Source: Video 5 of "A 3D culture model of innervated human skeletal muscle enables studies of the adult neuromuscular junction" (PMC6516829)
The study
The authors grow human muscle progenitors, in flat (2D) or gel (3D) culture, with or without motor neurons made from human pluripotent stem cells, and test whether nerve-muscle junctions form and work.

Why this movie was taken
It tests the motor neurons by themselves, without muscle. Motor neuron clusters (the methods describe derivation from WA09 embryonic stem cells) were cultured on a coated plate so neurites could regrow. They were loaded with the styryl dye FM 1-43 (green) during high-potassium stimulation, then washed. The dye labels membranes, including recycled vesicles; vesicle fusion with the cell surface can let it escape, so brightness is used as a readout of exocytosis. Clips are labelled by solution: KCl (60 mM) comes first and L-glutamate (50 µM) last; an HBSS saline control is also included, presumably between them. White lines outline neurites in the HBSS and glutamate clips. Live imaging was at 37°C. No clock is shown; a scale bar appears in the glutamate clip, probably 25 µm from the matching figure.

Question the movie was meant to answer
Does FM 1-43 fluorescence in the neurites change under each solution, and if so how and where?

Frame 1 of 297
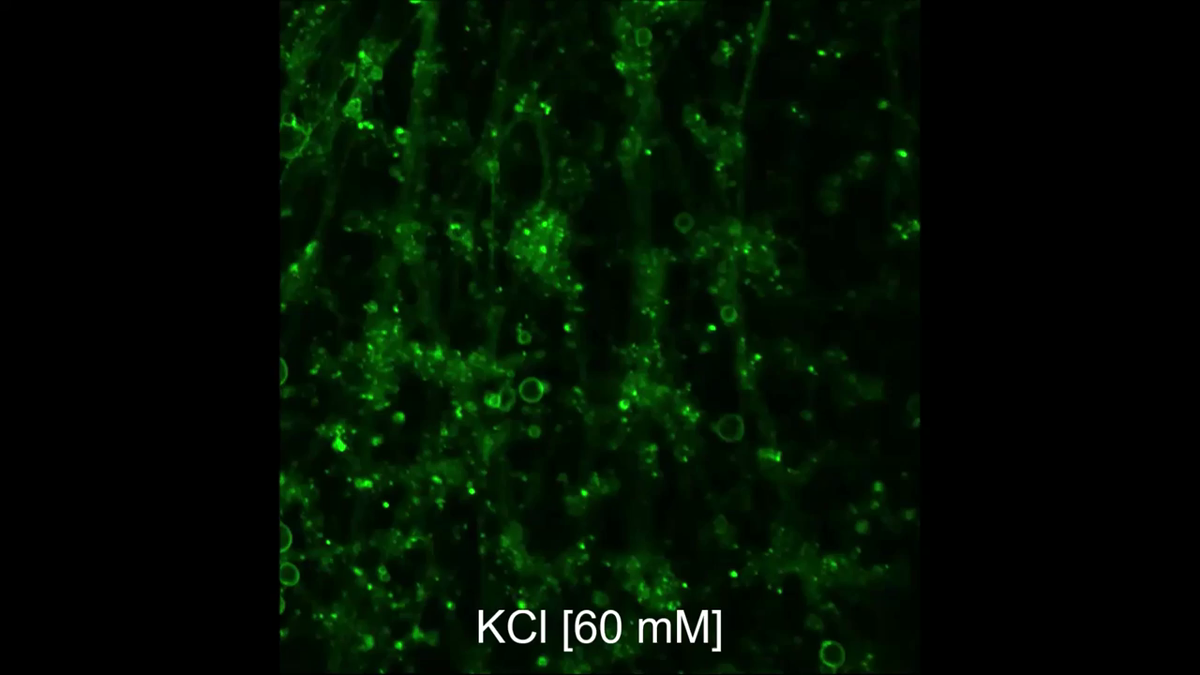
These human motor neurons, grown without muscle, hold FM 1-43 along their neurites, so this frame serves as the starting point for measuring dye loss. Long processes, probably bundled axons, run roughly parallel as dim tracks, with bright puncta strung along them and gathered in dense patches where neurites probably cross or swell into varicosities.

In neurons generally, depolarization opens voltage-gated calcium channels, and calcium entry drives vesicles to fuse with the plasma membrane. Membrane retrieved afterwards traps FM 1-43 from the bath, which is how loading in high potassium fills recycling vesicles. A second round of fusion lets the dye escape into dye-free medium, where it barely fluoresces. The 60 mM KCl should depolarize neurites directly, without needing a receptor; glutamate should act only if the neurons carry functional glutamate receptors, and HBSS controls for bleaching and passive dye loss.

The puncta are probably vesicle clusters, but some may be endosomes or dye left on surface membrane. The dim tracks fit residual plasma-membrane staining, and the hollow, rim-stained spheres are probably membrane blebs or swollen, unhealthy fragments rather than release sites. A single frame cannot show whether KCl has already acted; release would appear as puncta fading along neurites.

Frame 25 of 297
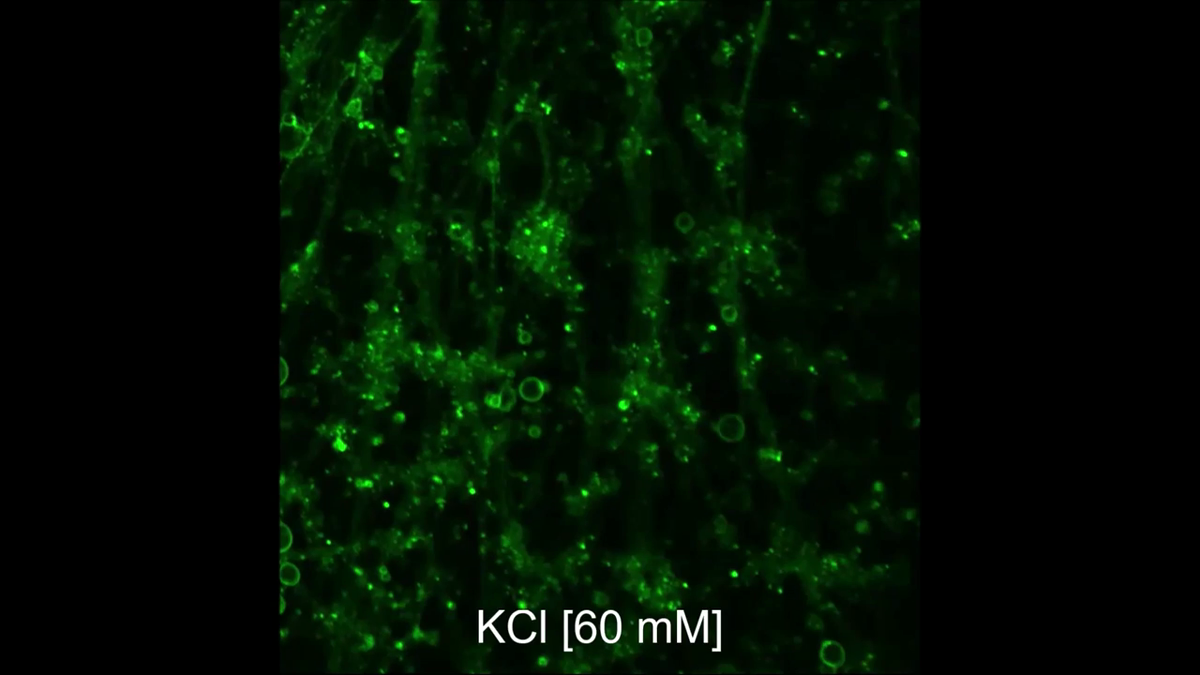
The motor neurons show no vesicle release yet: the FM 1-43 puncta, including those in the dense patches, stay in place and hold essentially all their signal. The dim neurite tracks and rim-stained spheres are just as steady. Little dye is therefore being lost to bleaching or washout under this illumination, although this stretch holds only a handful of separate images because each stays on screen for several frames.

The clip label does not prove that KCl has reached the cells, so this is probably a baseline. If KCl has arrived, few vesicles have fused so far or much of the dye sits in compartments that do not release readily, such as endosomes. In cultured mouse hippocampal neurons, FM 1-43 loss in 40 mM potassium has a time constant of about 15 seconds (PMC3824072), but with no clock here the delay cannot be judged. The puncta's fixed positions fit anchored vesicle clusters, though stationary endosomes would look the same.

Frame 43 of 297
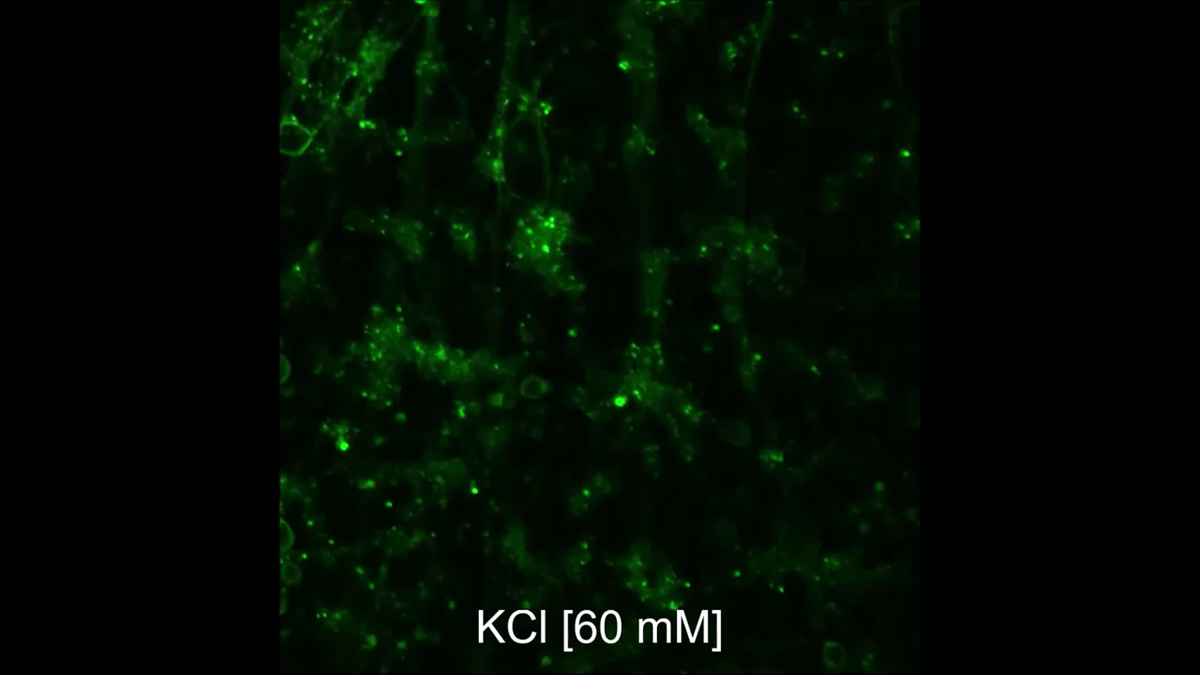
The motor neurons lose FM 1-43 abruptly after the flat baseline, in two main steps rather than by gradual fading. A typical punctum drops by about a sixth at frame 31, then by nearly a third more at frame 43, where it holds little more than half its starting brightness. Bleaching should not start this suddenly, so KCl probably reached the neurites here, and depolarization opening calcium channels could drive vesicles to fuse and give up dye.

The loss is not confined to release sites, however. At frame 31 neurite tracks and several membrane rims dim about as much as puncta do, and puncta in the upper-left bundle hold or slightly gain signal while those in the lower left lose over a quarter. At frame 43 several rims collapse at once into faint filled discs, which a focus shift explains and dye release does not. Fluid addition could both deliver KCl and nudge the focus. The dense central patch keeps about three quarters of its signal; its vesicles may not have fused yet, or its dye may sit in endosomes. Exocytosis is therefore plausible here, but needs the HBSS comparison.

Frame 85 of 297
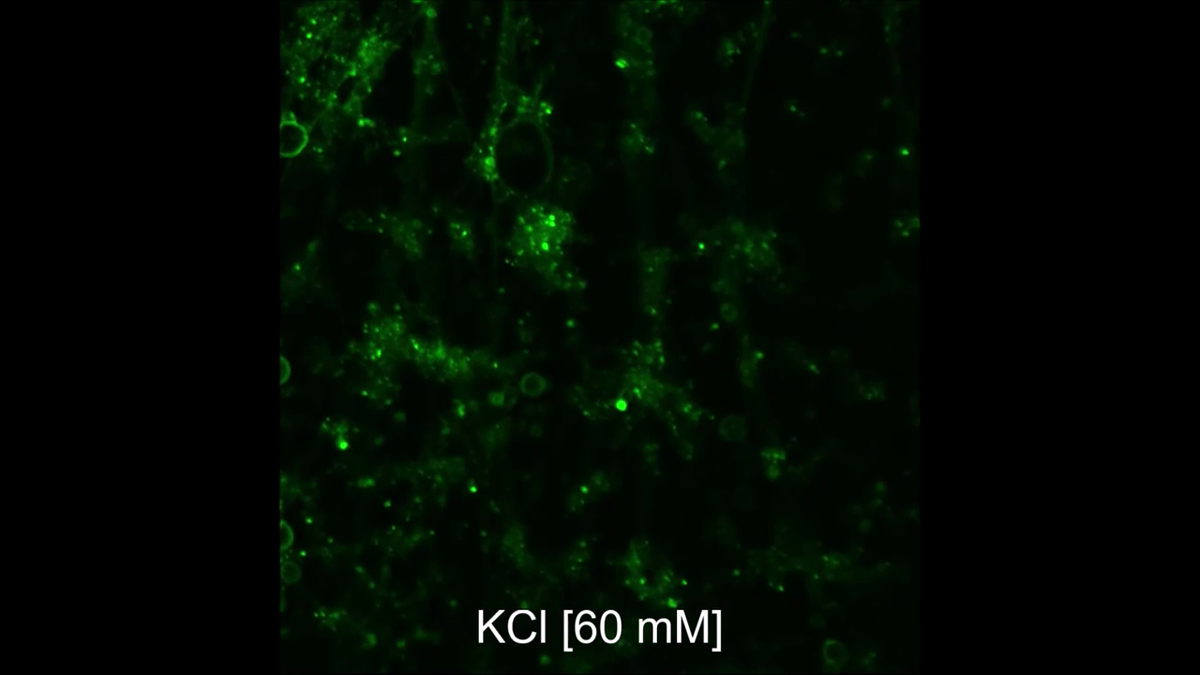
The motor neurons lose FM 1-43 more slowly now. A typical punctum falls by roughly a further sixth, and the dense central patch loses about as large a share, so that patch is no longer being spared. The brightest puncta in the network fade at least as much as the dim ones. Slow loss under sustained depolarization would fit reserve vesicles fusing after a readily released pool, but bleaching or dye leaving surface membrane would give the same shared fading.

Region matters more than type of structure. Puncta in the upper-left bundle barely change, while those in the upper right lose about a quarter. The sphere beside the upper-left bundle and the oval beside the upper neurite become more complete rings, whereas other spheres remain faint discs. A tilted or drifting focal plane explains this better than vesicle biology; potassium chloride entry with water, swelling these membranes, is another possibility. The fading therefore remains compatible with exocytosis without demonstrating it.

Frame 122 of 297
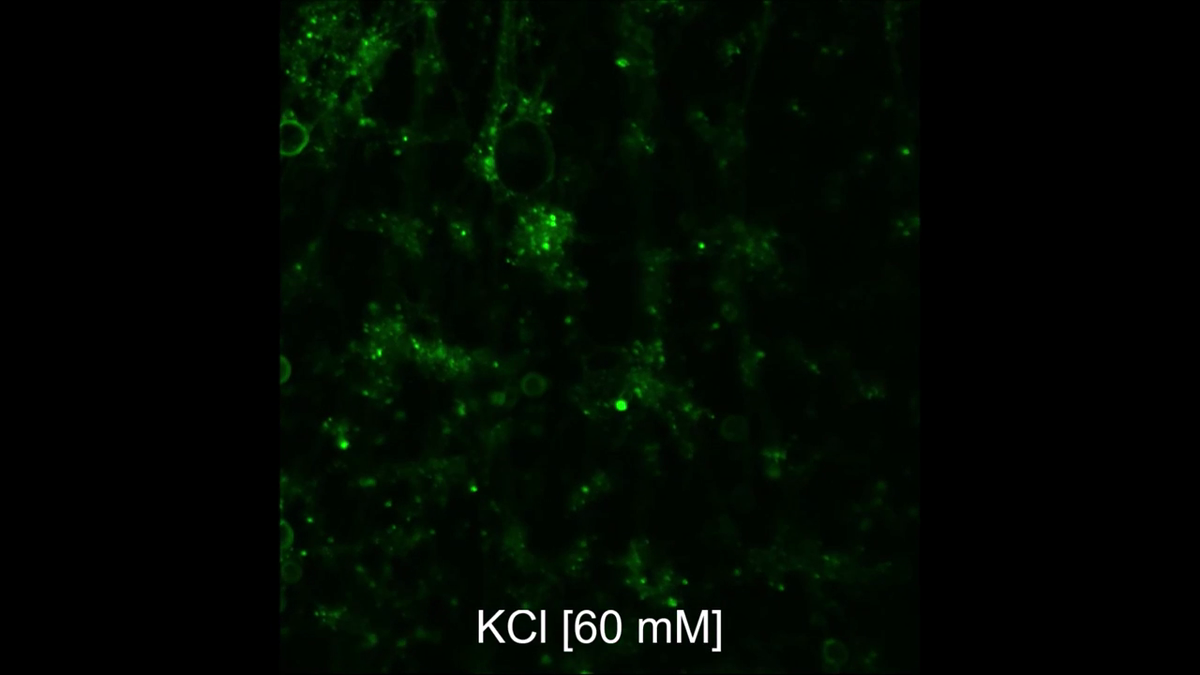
The motor neurons keep losing FM 1-43 at a modest pace, with a typical punctum falling by a little under a fifth. Puncta stay in place and fade together. Much of this loss comes in one small step at frame 115, when puncta, the dense patch and the upper-left bundle all drop by about an eighth, after which part of the signal returns. A partly reversible drop shared by every structure points to focus or illumination rather than vesicles fusing.

The rims of the oval and small hollow spheres fade too, and their outlines keep the same size, so swelling explains this stretch poorly. The shared fading weakens the earlier case for selective release: slow bleaching or dye washing out of surface membrane probably contributes. Any exocytosis adding to it would be slow, perhaps from reserve vesicles fusing under continued depolarization, or limited because calcium channels have inactivated. The retained puncta probably include endosomes or vesicles that do not fuse readily. Only a slower loss in HBSS would separate these causes.

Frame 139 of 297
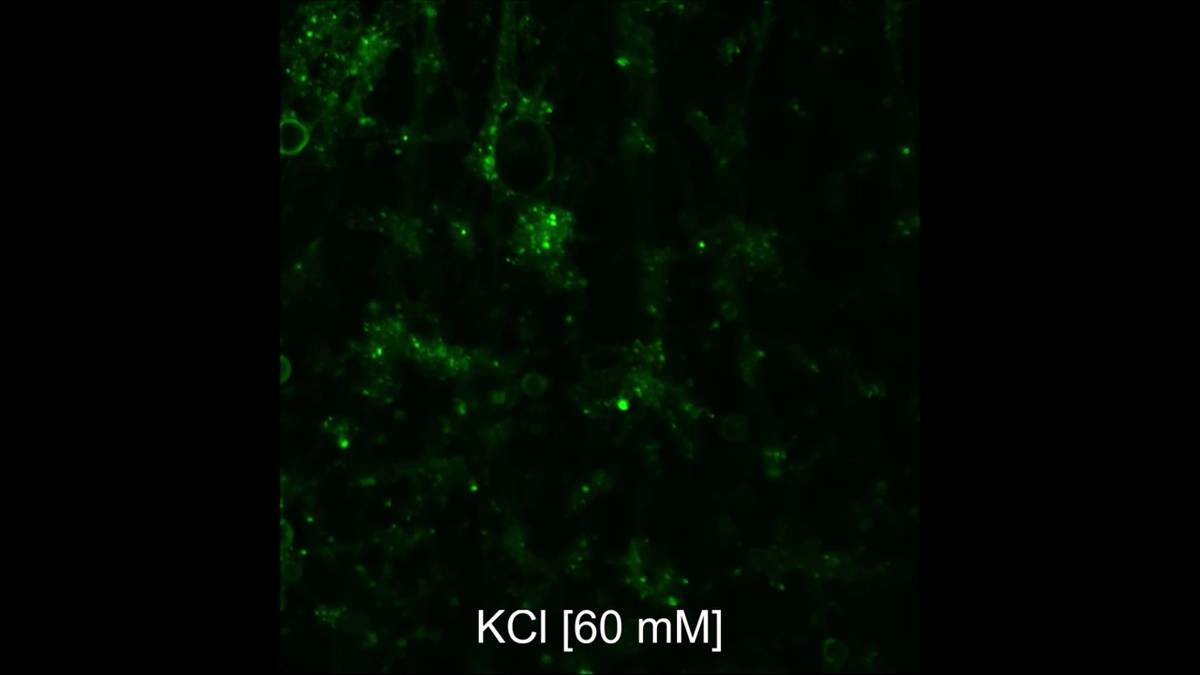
The motor neurons lose a little more FM 1-43, so the dye loss under KCl has not clearly levelled off. Over this short stretch a typical punctum gives up another twelfth or so of its remaining signal, about the same pace per image as since frame 43. The dense central patch, the puncta along the neurite beside the oval and the clusters in the lower network keep their pattern, and all regions dim by a similar share along with the membrane rims. No punctum moves far enough to show transport.

A steady, shared decline gives no sign of a readily released vesicle pool running out at this point. It fits slow bleaching, dye leaving surface membrane or reserve vesicles fusing slowly, and brightness alone cannot separate these. A typical punctum still holds about a third of its starting brightness, so prolonged KCl exposure, if it reached the cells, left a substantial part of the labelled membrane unreleased, probably in endosomes or in vesicles reluctant to fuse.

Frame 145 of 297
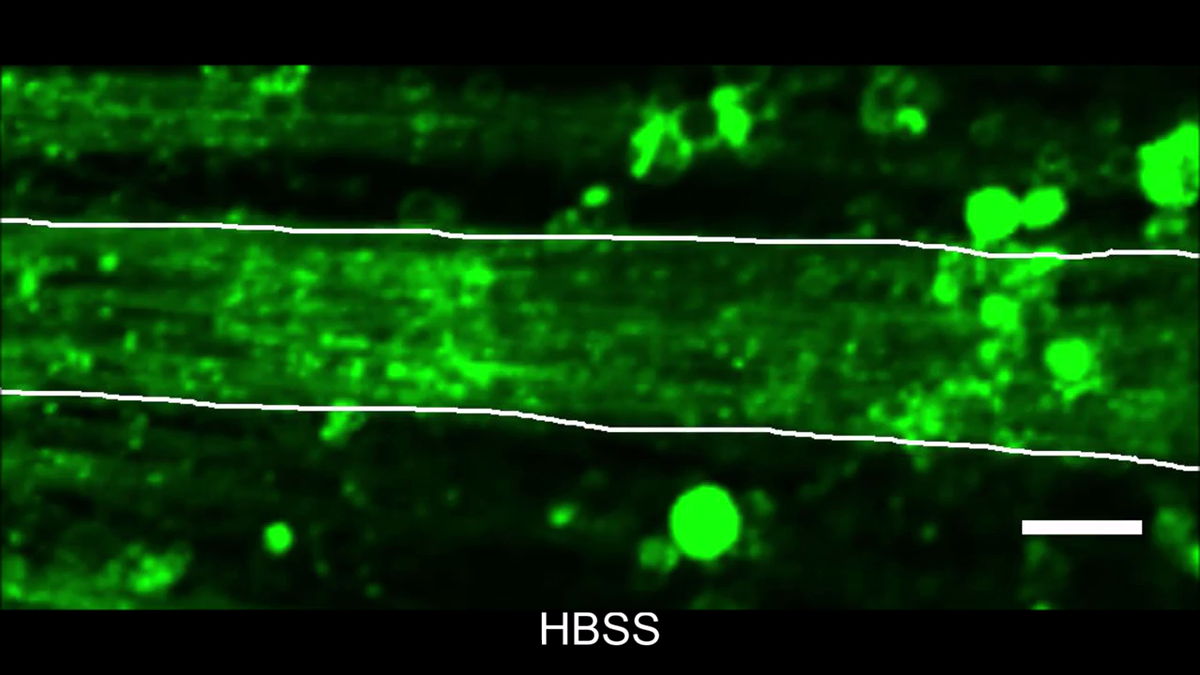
The motor neurons are now in HBSS, the unstimulated control, in a different field. The stronger FM 1-43 signal is therefore a new starting point, not recovery or reloading after KCl. The outlined structure is probably a bundle of many neurites, since fine parallel strands run along it; if the scale bar is 25 µm, it is roughly 35–45 µm wide, far too thick for one axon. Puncta among the strands probably include recycled vesicles and endosomes, over a diffuse signal from surface membrane and out-of-focus neurites.

HBSS normally has low potassium, so calcium channels should stay mostly closed and only spontaneous fusion should release dye. Steady puncta would support KCl-driven exocytosis, whereas similar fading would point to bleaching or washout. The large, solidly stained round bodies are probably dying cells or debris that took up dye; they look saturated, so modest loss there would be hidden. The strands and puncta are the useful readout.

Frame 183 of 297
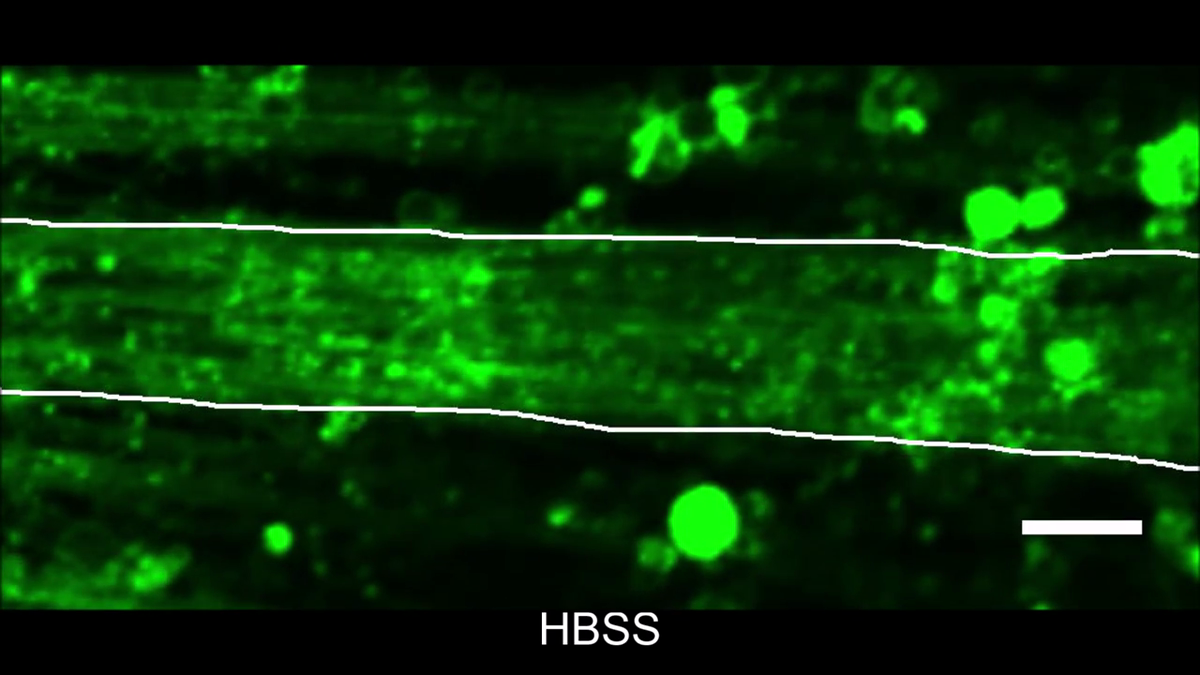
The motor neurons in HBSS largely keep their FM 1-43, as expected if resting neurites keep most calcium channels shut and fuse vesicles only occasionally. Within the outlined bundle, the same puncta and fine strands persist in place, and no punctum clearly empties. The signal sinks by about 6%, mostly around frames 155 to 165 after a nearly flat start, and puncta, the diffuse label between them and the neighbouring neurites dim by the same share. A loss this even fits bleaching, dye leaving surface membrane or a slight disturbance better than release at particular sites, though sparse spontaneous fusion could be hidden in it.

This background loss probably also contributed to the slow fading in KCl. By frame 43 of that clip, however, a typical punctum had lost close to half its brightness. That favours some depolarization-driven loss, but only modestly: the fields differ in brightness and neurite density, the KCl steps were partly focal, and frames cannot be equated with time because the KCl clip holds each image much longer on screen.

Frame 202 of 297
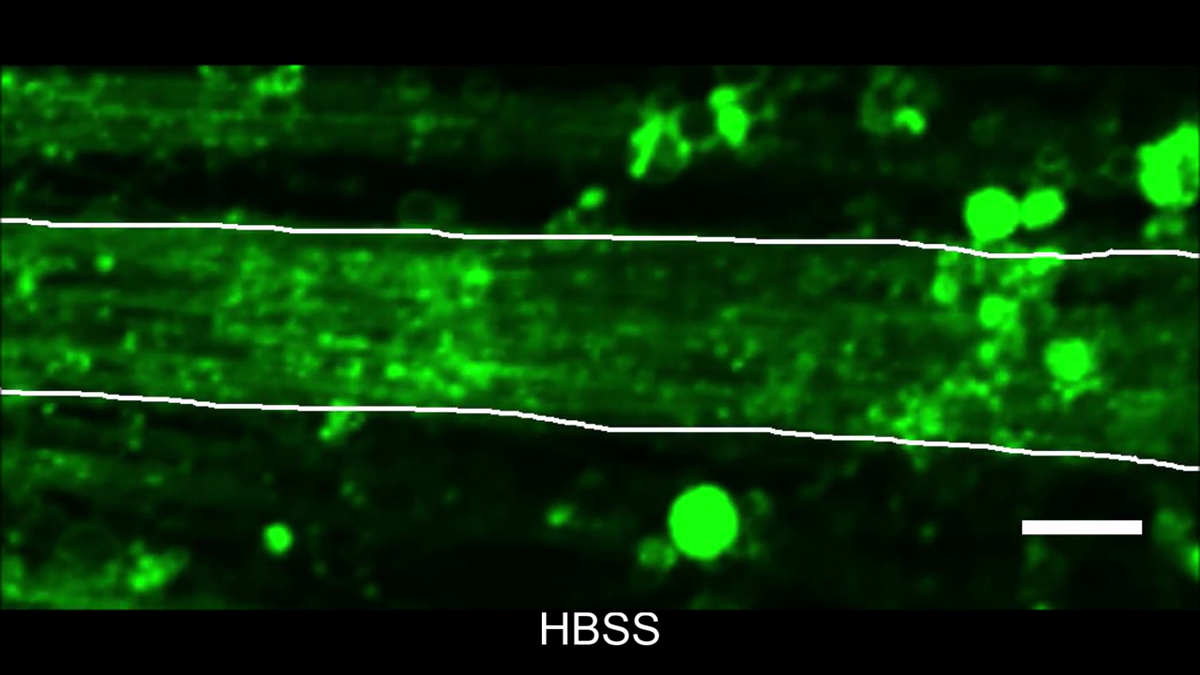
The motor neurons in HBSS keep losing FM 1-43 slowly, by about another 5% in this stretch. Within the outlined bundle, the clustered puncta and the fine strands between them keep their positions, and puncta and diffuse label fade by the same share, as do neurites outside the bundle. No single release event stands out, as expected for resting terminals whose calcium channels stay mostly shut.

The loss since frame 145 now reaches roughly a tenth and is not slowing, which fits steady bleaching or slow washout better than a surface-membrane pool running dry. Spontaneous fusion could add to it but should not dim puncta and membrane so equally. This sets the background that any stimulated loss must exceed: a typical punctum in KCl lost well over half its brightness, so the KCl loss is much larger, although focus shifts and unknown image timing keep the size of the excess uncertain.

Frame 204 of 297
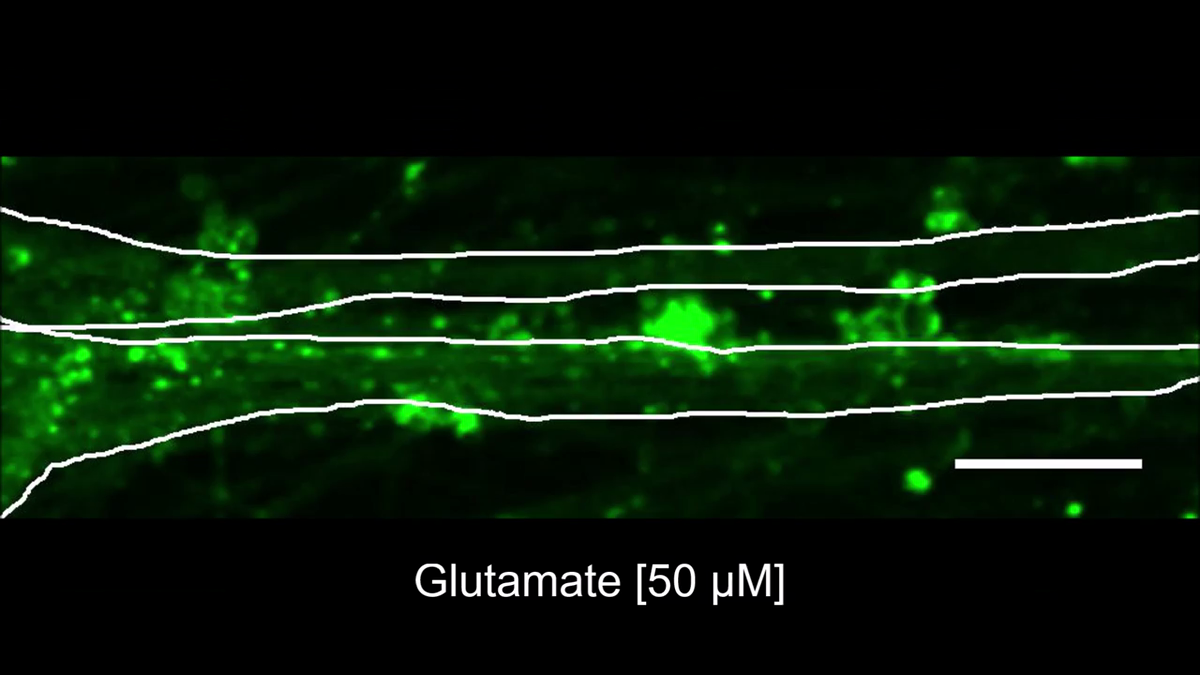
The motor neurons are now in the glutamate clip, in a new field, so the dimmer FM 1-43 compared with HBSS is a fresh baseline and not dye lost to glutamate. Two neurite tracks are outlined, probably thin bundles about 5–10 µm across if the bar is 25 µm. Small puncta, probably recycled vesicles mixed with endosomes, are densest where the tracks meet and widen, and sparser along the straight stretches over a faint membrane signal.

Unlike KCl, glutamate must first open ionotropic receptors. If these lie mainly on cell bodies and dendrites, release along axons would need action potentials to travel there and open calcium channels; receptors on the neurites could act locally. Fading of puncta within the outlines, beyond the slight HBSS loss, would support either route. The bright clump and ringed spheres between the tracks are probably debris or blebs, so they are poor readouts of release.

